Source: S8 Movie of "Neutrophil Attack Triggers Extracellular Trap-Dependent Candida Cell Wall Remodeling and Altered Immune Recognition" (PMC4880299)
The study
The authors put hyphae (filaments) of the fungal pathogen Candida albicans together with mouse bone-marrow neutrophils and examine what happens to the fungal cell wall, using live imaging, stains, mutants and infected mice.

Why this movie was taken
It belongs to the experiments with inactivated fungi, for comparison with live hyphae filmed in a similar way. C. albicans strain SC5314-GFP was killed by UV, a minimally invasive method; its biotinylated surface was labelled with streptavidin-Alexa 647, and it was then incubated with neutrophils in a heated imaging dish (37°C). Single panel: only the far-red channel is shown, recoloured green, so green here is the streptavidin label on the cell wall and not the GFP. Neutrophils carry no label in this channel; the companion S7 Movie adds the transmitted-light (DIC) view. 16 frames, 1 min apart, 2x2 binning; one representative of 27 time-lapses. No clock or scale bar is given for the movie.

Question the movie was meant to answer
How does the surface streptavidin signal on UV-inactivated hyphae behave over time in the presence of neutrophils, and where along the hypha does any change occur?

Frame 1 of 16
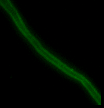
The hypha is a tubular filament of *C. albicans*, killed by UV but with its wall apparently intact. In this fungus, mannoproteins form the outer wall and largely mask the β-glucan and chitin beneath. The biotin probably sits mainly on exposed surface proteins, so streptavidin reports the outer coat. The label fits this: it follows both flanks as two brighter lines with a dimmer interior, as expected for a labelled shell around an unlabelled cytoplasm.

Neutrophils recognise hyphae through receptors such as Dectin-1 and CR3, and attack filaments too long to engulf with oxidants, proteases and extracellular traps. They are unlabelled here, so contact has to be read from the companion transmitted-light view of this same field. A live hypha could answer an attack by remodelling its wall; a dead one cannot synthesise new wall. Any local loss, clumping or redistribution of label should therefore come from neutrophil action or passive effects, without an active fungal response.

At this starting point the coat is continuous and nearly even along the visible hypha, with no gaps. One small brighter spot lies on one flank near the bend. The companion view shows no neutrophil touching this stretch yet, so the spot is more likely an aggregate of label or labelled protein than an attack site.

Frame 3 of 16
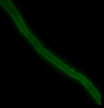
The dead hypha's protein coat keeps its pattern through these two minutes, even though a neutrophil now touches it. In the companion transmitted-light view of this field, a rounded neutrophil has arrived at the wall between the spot and the bend, on the opposite flank. Both flanks still carry continuous label there, with no gap or new cluster, so this first contact has not yet measurably stripped or rearranged surface protein.

The label as a whole dims by about a tenth, by the same share along the whole filament and already before the neutrophil appears. That suits bleaching better than an attack at one contact site.

The small bright spot stays at the same place on the wall through all three time points, so it is a real feature attached to the surface rather than noise. It has neither grown nor drawn label from the wall beside it, and the neutrophil is not sitting on it, which favours a pre-existing aggregate of labelled protein.

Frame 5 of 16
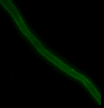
The neutrophil that had touched the dead hypha has let go, and the protein coat it touched remains intact. The companion transmitted-light view shows the contact site free by the intermediate minute, with a neutrophil now on the other side of the filament, not touching it and leaving the view by the last time point. Whether it is the same cell cannot be said. The former contact stretch carries as much label as the wall on either side, with no stripped patch, new cluster or shed material. A contact of a minute or so was therefore too brief, or too light, to remove visible surface protein.

The whole coat goes on dimming slowly and evenly, as bleaching would do. The small spot keeps its place on the wall and fades slightly with the rest, so proteins are not being gathered there.

The hypha itself hardly moves, shifting by only a few per cent of its width and without bending. The visiting neutrophil left it in place.

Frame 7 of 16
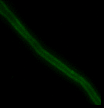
The dead hypha is being flexed from outside, while its protein coat stays intact. It cannot grow or generate force itself, and the companion transmitted-light view shows no neutrophil touching the visible stretch. The force therefore acts from beyond the view, probably a neutrophil pulling or pushing on another part of the hypha; fluid motion acting on a loosely attached filament remains possible.

The stretch beyond the bend swings one way in the first minute and back past its starting position in the next. The opposite arm shifts sideways by a little more than half a filament width, mostly in the second minute, and straightens. The middle moves less, so this is bending rather than whole-field drift, and the reversal would suit fluctuating traction.

Despite this handling, label remains continuous on both flanks, with no stripped or clustered patch. The small spot keeps its place along the wall but now lies very slightly inward from the edge, as a slight roll of the hypha would produce. Mechanical strain alone is therefore not visibly rearranging the coat.

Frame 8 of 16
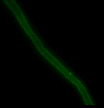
The dead hypha is now being swung almost as one stiff rod, and its protein coat still shows no local change. All three stretches turn the same way by roughly ten degrees, pivoting near the middle, and both bends keep nearly the same angle. Unlike the uneven flexing before, this step is mostly rotation. The persistent bends are therefore probably part of the hypha's set shape, held by the stiff glucan and chitin wall that remains after death.

The opposite swing of the two ends rules out simple stage drift. Neutrophils tugging on parts outside the view are a likely cause, but fluid could also turn a poorly anchored filament.

Label stays continuous along both flanks, so a larger movement still has not stripped or gathered surface protein. The small spot travels with the wall, keeping about the same distance from the nearby bend. It is sharper and back at the edge, as a slight roll or better focus would produce; this is not evidence of new clustering.

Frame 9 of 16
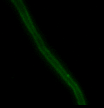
The dead hypha is again being turned as a nearly rigid rod, and its protein coat rides along unchanged. All three stretches rotate the same way by about five to seven degrees, a smaller step than the last. The two ends swing in opposite directions around a point just past the upper bend, while both bends keep their angles to within a couple of degrees. This repeat strengthens the view that the bends are set into the glucan and chitin wall. The nearly still middle could be a point of adhesion, or simply the natural pivot of a rod pushed at its ends; unlabelled neutrophils remain a probable but unproven source of force.

The streptavidin-labelled coat stays continuous on both flanks, and the spot keeps its size and its distance from the lower bend. Eight minutes in, a wall that cannot remodel itself shows no local gathering or loss of surface protein, despite repeated movement.

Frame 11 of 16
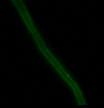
The dead hypha has mostly come to rest, its protein coat still unchanged, and a neutrophil is now approaching it. The companion transmitted-light view, empty of neutrophils through the swings and at the intermediate minute, shows one entering at the last time point on the side of the upper arm, with a ruffled edge turned toward the hypha but not yet touching it. The earlier swings were therefore not caused by a cell on the visible stretch; whatever turned the hypha from beyond the view has let go, settled or come into balance.

The stretch carrying the spot and the arm beyond the lower bend hold their positions almost exactly. Only the upper arm still flexes, by one or two degrees, its far end moving aside in the first minute and returning in the second. The upper bend keeps its angle to about a degree, as a stiff wall would.

The streptavidin label remains continuous on both flanks, and the spot shows no net growth. Ten minutes in, before this neutrophil makes contact, there is still no visible local exposure, shedding or clustering of surface protein.

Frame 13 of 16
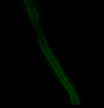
A neutrophil has attached to the dead hypha, and the coat beneath it is losing its streptavidin signal. The companion transmitted-light view of this field shows the cell touching the upper arm at the intermediate minute, when the label there is still as strong, relative to the rest, as before. One minute later the neutrophil has spread along and partly around the arm, and the label above the upper bend, under the middle of the cell, has fallen to less than half of its relative level over about two filament widths. Both labelled flanks remain visible farther along.

Attachment itself is thus not enough; the loss comes with the spreading. A neutrophil could do this by cutting or stripping surface proteins with proteases, or by oxidising the dye, and the label alone cannot separate these. No cluster or shed label lies beside the wall. A slight dimming of the whole filament in the same minute suits a small focus shift, but the dimming under the cell is far deeper.

Almost all the movement also falls in the second minute: the upper arm and the stretch carrying the spot turn about seven degrees, while the arm beyond the lower bend hardly turns, so that bend opens. The timing makes the spreading neutrophil the probable source of force. The spot rides along without growth.

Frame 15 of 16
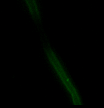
The neutrophil stays spread over the dead hypha, and the coat beneath it keeps losing streptavidin signal until a dark gap is left. Relative to the wall beyond the spot, the label at the centre drops from about a third to a tenth in the first minute and to a few per cent in the second. The stretch below half strength grows from about two to five filament widths, outward in both directions, and comes to nearly match the length of the neutrophil seen in the companion transmitted-light view.

The centre of the loss keeps the same distance from the spot, so it belongs to one patch of wall. In transmitted light the hypha runs into and out of the neutrophil still in focus, and the labelled flanks next to the gap stay sharp, so loss at the contact is much more likely than a hypha arching out of the focal plane. The smooth fading at the gap's edges suits an attack that begins under the middle of the cell and spreads to its margins.

The fungus is dead, so it cannot be removing its own coat. Protease stripping and oxidative quenching of the dye both remain possible; no label gathers at the edges or visibly drifts away. The filament moves by only a fraction of its width, and elsewhere the coat is continuous.

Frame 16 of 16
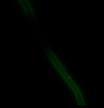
The recording ends with the neutrophil still wrapped around the dead hypha and the coat beneath it essentially gone from view. At the centre of the contact the streptavidin signal is now below one per cent of that on the wall beyond the spot. The almost dark stretch is about three and a half filament widths long, and the part below half strength about five and a half, close to the neutrophil's own length. The loss also creeps a fraction of a width along the wall toward the spot.

The hypha and the neutrophil shift together: the upper arm swings by more than half a filament width toward the side the cell came from, the far end moves the opposite way, and the stretch carrying the spot turns about five degrees. The attached cell is probably pulling on it.

No label gathers at the gap's edges, and the spot is dimmer, not larger; the whole filament dims in this last minute too, probably a focus shift. Over fifteen minutes, neither movement, nor a brief touch, nor time alone opened a gap; one sustained contact did, within about four minutes of the first touch. A dead fungus was enough, so loss of coat signal does not require an active fungal response. Whether the protein was removed or its dye destroyed is not shown.

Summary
The mannoprotein-rich outer coat of this *C. albicans* hypha, reported by streptavidin, lies over a stiff glucan and chitin wall that cannot rebuild after UV killing. From 0 to 11 min (frames 1–12) label stayed continuous on both flanks, while one small spot rode along without growth. The companion S7 Movie shows this same field in transmitted light. In it, a neutrophil touched the wall briefly at 2 min (frame 3) and left no mark. The hypha flexed at 5–6 min and swung almost as a rod at 7–8 min with no neutrophil on the visible stretch, so that force came from beyond the view, probably another neutrophil, or from fluid.

A neutrophil approached at 10 min (frame 11), touched the upper arm at 11 min and had spread around it by 12 min (frame 13). From then the label beneath it fell. Relative to the wall beyond the spot, the centre went from about 77% at 11 min to 35%, 12%, 4% and below 1% at 12, 13, 14 and 15 min. By the end an almost dark gap of about three and a half filament widths lay under the cell, with a fading margin at each end.

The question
Surface streptavidin on the UV-killed hypha was lost locally, quickly and without recovery, and only where a neutrophil had attached and spread. The loss began under the middle of the cell above the upper bend and widened in both directions to nearly match the cell's length. Wall outside the contact kept its labelled flanks; no cluster or shed label formed.

The fungus was dead, so its own activity is not needed for this loss; neutrophil action is the likely cause. The S2 Movie shows a live hypha losing label in a similar local way at neutrophil attachment. Other work links neutrophil-triggered glucan exposure and chitin deposition to extracellular traps (PMC6067721), but neither traps, glucan nor chitin are reported here. Bowing out of focus is unlikely: the hypha enters and leaves the neutrophil in focus, and the gap follows one patch of wall.

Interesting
1. The gap's centre stays about seven filament widths from the spot between frames 13 and 16, although the hypha moves. The damage is therefore fixed to a patch of wall. Confidence is high for the place, low for the chemistry: proteases could strip the protein, or oxidants could destroy the dye. Test with a second wall stain, and with neutrophils lacking NADPH oxidase or given protease inhibitors.

2. A touch of about a minute did nothing, and label was still normal at first contact on the upper arm; loss came with spreading. Neutrophils may need a tight, sealed contact to concentrate their attack. Confidence is moderate, from one cell. Test by measuring contact area and time against loss in all the time-lapses, and with neutrophils with blocked actin.

3. Label dims along the whole filament, by over a third before the lasting contact begins. Bleaching is most likely, because the loss is even and proceeds with no neutrophil in view. Extra drops along the whole length at frames 13 and 16, partly regained after the first, suggest small focus shifts. Confidence in the dimming is high, in its cause moderate. Test with neutrophil-free imaging and fewer exposures.

